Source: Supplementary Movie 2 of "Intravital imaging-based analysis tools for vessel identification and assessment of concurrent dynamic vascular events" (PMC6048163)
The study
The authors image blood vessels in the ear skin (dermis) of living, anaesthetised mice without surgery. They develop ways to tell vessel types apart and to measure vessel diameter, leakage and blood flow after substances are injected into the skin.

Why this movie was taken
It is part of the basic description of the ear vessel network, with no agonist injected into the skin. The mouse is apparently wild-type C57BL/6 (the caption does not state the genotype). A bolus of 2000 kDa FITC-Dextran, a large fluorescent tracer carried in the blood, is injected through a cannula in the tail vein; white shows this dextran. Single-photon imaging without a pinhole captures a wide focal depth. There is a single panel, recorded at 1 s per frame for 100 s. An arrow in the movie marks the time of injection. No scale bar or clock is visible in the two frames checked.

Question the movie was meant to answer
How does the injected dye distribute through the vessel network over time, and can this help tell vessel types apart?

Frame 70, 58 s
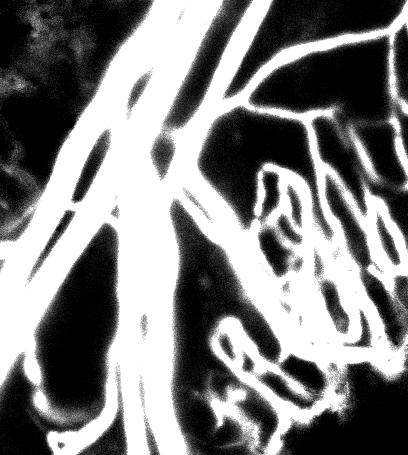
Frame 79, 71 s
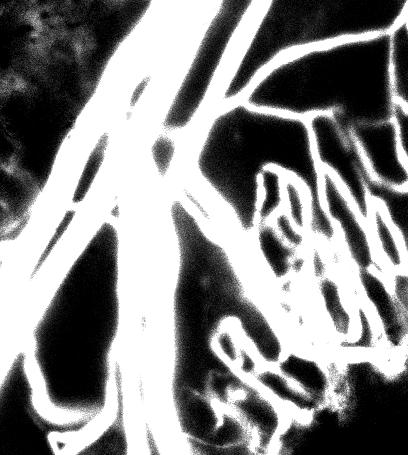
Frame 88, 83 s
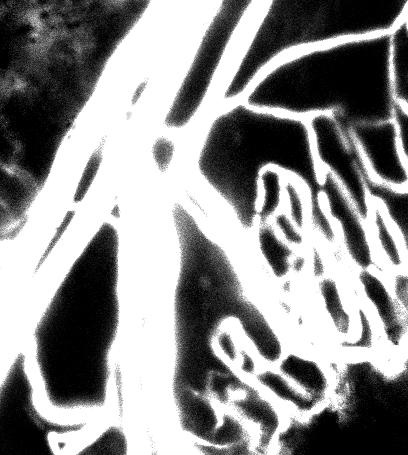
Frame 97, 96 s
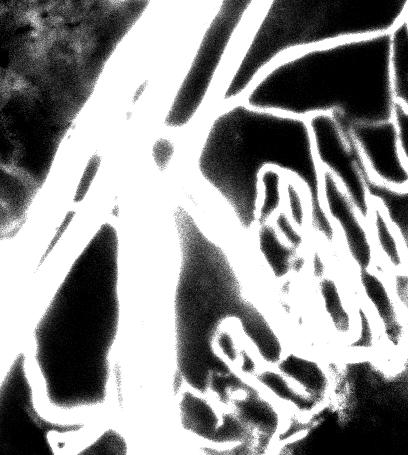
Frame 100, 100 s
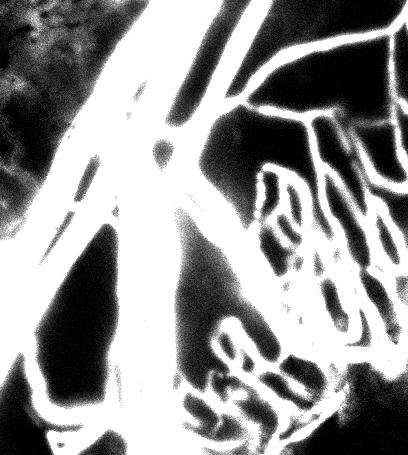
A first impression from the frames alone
A weakly labelled capillary fills abruptly from the edge of a large vessel, late in the recording. Frames: the path is weak at 76 to 90 s. At 93 s it is suddenly bright next to the large vessel, then extends toward the tangle through 100 s, while nearby loops keep their sharpness. Knowledge: capillary perfusion is intermittent and can switch after a cell plug clears or arteriolar tone changes. Inference: if the large-vessel edge here is the venule, as its late filling suggests, plasma may be entering from the venous side, which would be reversed flow in a capillary. An arteriole crossing under the venule would explain it more simply.

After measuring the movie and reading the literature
A nearly still skin capillary suddenly starts flowing
In one movie of one mouse ear, about a minute after dye first arrived, one capillary that had been nearly still began to flow within two seconds, running away from the edge of a venule and pushing a plug of undyed blood ahead of it; where that blood came from cannot be seen.

One capillary in a resting mouse ear starts to carry blood abruptly near the end of this recording, running away from a venule's edge. This is one event in one movie. Where the blood came from, and what started it, could not be tested: there is no depth stack, no red-cell tracking and no second bolus movie, and the overlap with the venule is saturated.

The observation holds. The stub beside the venule brightens slowly for about 25 frames, so it was nearly but not perfectly still. Its dye is swept away in frame 94 and it is bright in frame 95. What shows flow and not mere brightness is a plug of undyed blood: its centre moves from (215,400) to (250,429) over frames 94 to 98, ahead of the dye. Drift, gain and a control stretch of venule wall do not explain it. Dark patches also appear in the wider capillary at other times, but none begins in the stub and none is followed by filling there.

The reader was right that the large vessel is a venule at that edge. All three paths examined there brighten first at the venule end, though glare lies at that end too. A more distant capillary begins in the same frame 95. I treat that as suggestive only, because six other patches of the field also switch on late, between frames 72 and 83.

The interpretation is only partly supported. This is a start of flow, not a reversal of running flow. The venule as source is not shown: the first fluid was undyed although the venule had long been full, and a dimmer gap separates the limb from part of the wall. Against a hidden source, the limb merges with the venule glare at two places and was just large enough to have held the plug itself. I put a hidden crossing feed at 0.65 and the venule at about 0.25.

The paper does not report the event. Its figure of this field ends at 60 s and its heatmap at 40 s; the event is at about 71 s on that clock. Supplementary Figure 1 shows another field. The authors do mention temporarily empty vessels, and stalled capillaries are known in mouse skin. What remains new is one clear view of an onset and its direction.

Verdict: real, a single case of a known behaviour, with an open question about its source. In this movie, dye arriving late in a capillary reflected a delayed start of flow.

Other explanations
1) Blood entering from the venule, against the expected capillary-to-venule direction (about 0.25). For: venule identity; merging with the glare at two places; 3 of 3 paths examined at this edge (A, B, C) brighten first at the venule end. Against: undyed fluid came first; gap beside the wall; needs venule pressure above that of a node fed by the arteriolar tangle; for B and C the glare lies at that same end and may bias the reading.
2) Arteriole or capillary crossing the venule (about 0.65). For and against as in best explanation; its absence from view means nothing because the overlap is saturated.
3) Left-side arc passing beneath the pair (within rival 2, about 0.1). Half-rise frames 75 to 82 toward the pair, but B starts at 74-77 and A at 94-95, so timing does not fit well.
4) Focus, drift or display change (<0.03): controls unchanged.
5) Leak into tissue (<0.03): bounded lumen and a moving plug. A slow haze beside the venule does rise in the same period (flanks 32-55 to 75-97, frames 92-100), partly glare from the new bright vessel.
6) Reversal of a steady previous flow: not supported; the stub was nearly still.
7) An ordinary undyed plug in an already flowing capillary (about 0.05): dark patches do occur in the wide band at other times, but none starts in the stub or is followed by lasting filling of it.

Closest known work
Nearest opened: PMC10473701 (passages), mouse skin capillaries with obstructed or inconsistent red-cell flow at rest. Same: stalled skin capillaries without added stimulus. Differs: counts stalled segments, with no bolus front or onset direction in the passages read.
PMC6048163 (opened, passages and Fig. 2): same movie; mentions temporarily empty vessels, not this onset.
PMC12340613 (opened, passages): capillary stalls and resumption in mouse cortex; different organ.
PMC2914665 (opened, passages): theory of random interruption and resumption of microcirculatory flow.
PMC6750893 (opened): no match for reversal terms.
PMC13334891, PMC8754422 (listing only): stalling reviews.
Left as new: one directly seen onset front, with displaced undyed plug, running from a venule edge in ear skin. Ten title-and-abstract searches found no such report, which is weak evidence of absence.

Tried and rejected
Drift, gain and focus: rejected. Loss of dye from the venule edge: not seen. Volume budget to prove a hidden reservoir: inconclusive, clipped. Left arc as feed: poor timing. Fully static stub: rejected, its net signal rose 31 to 81. Uniqueness of the plug: dark patches occur elsewhere in the band. Shared pressure change linking A and D: dropped to suggestive, since six other late-onset regions exist. Movies 1 and 3: not testable.

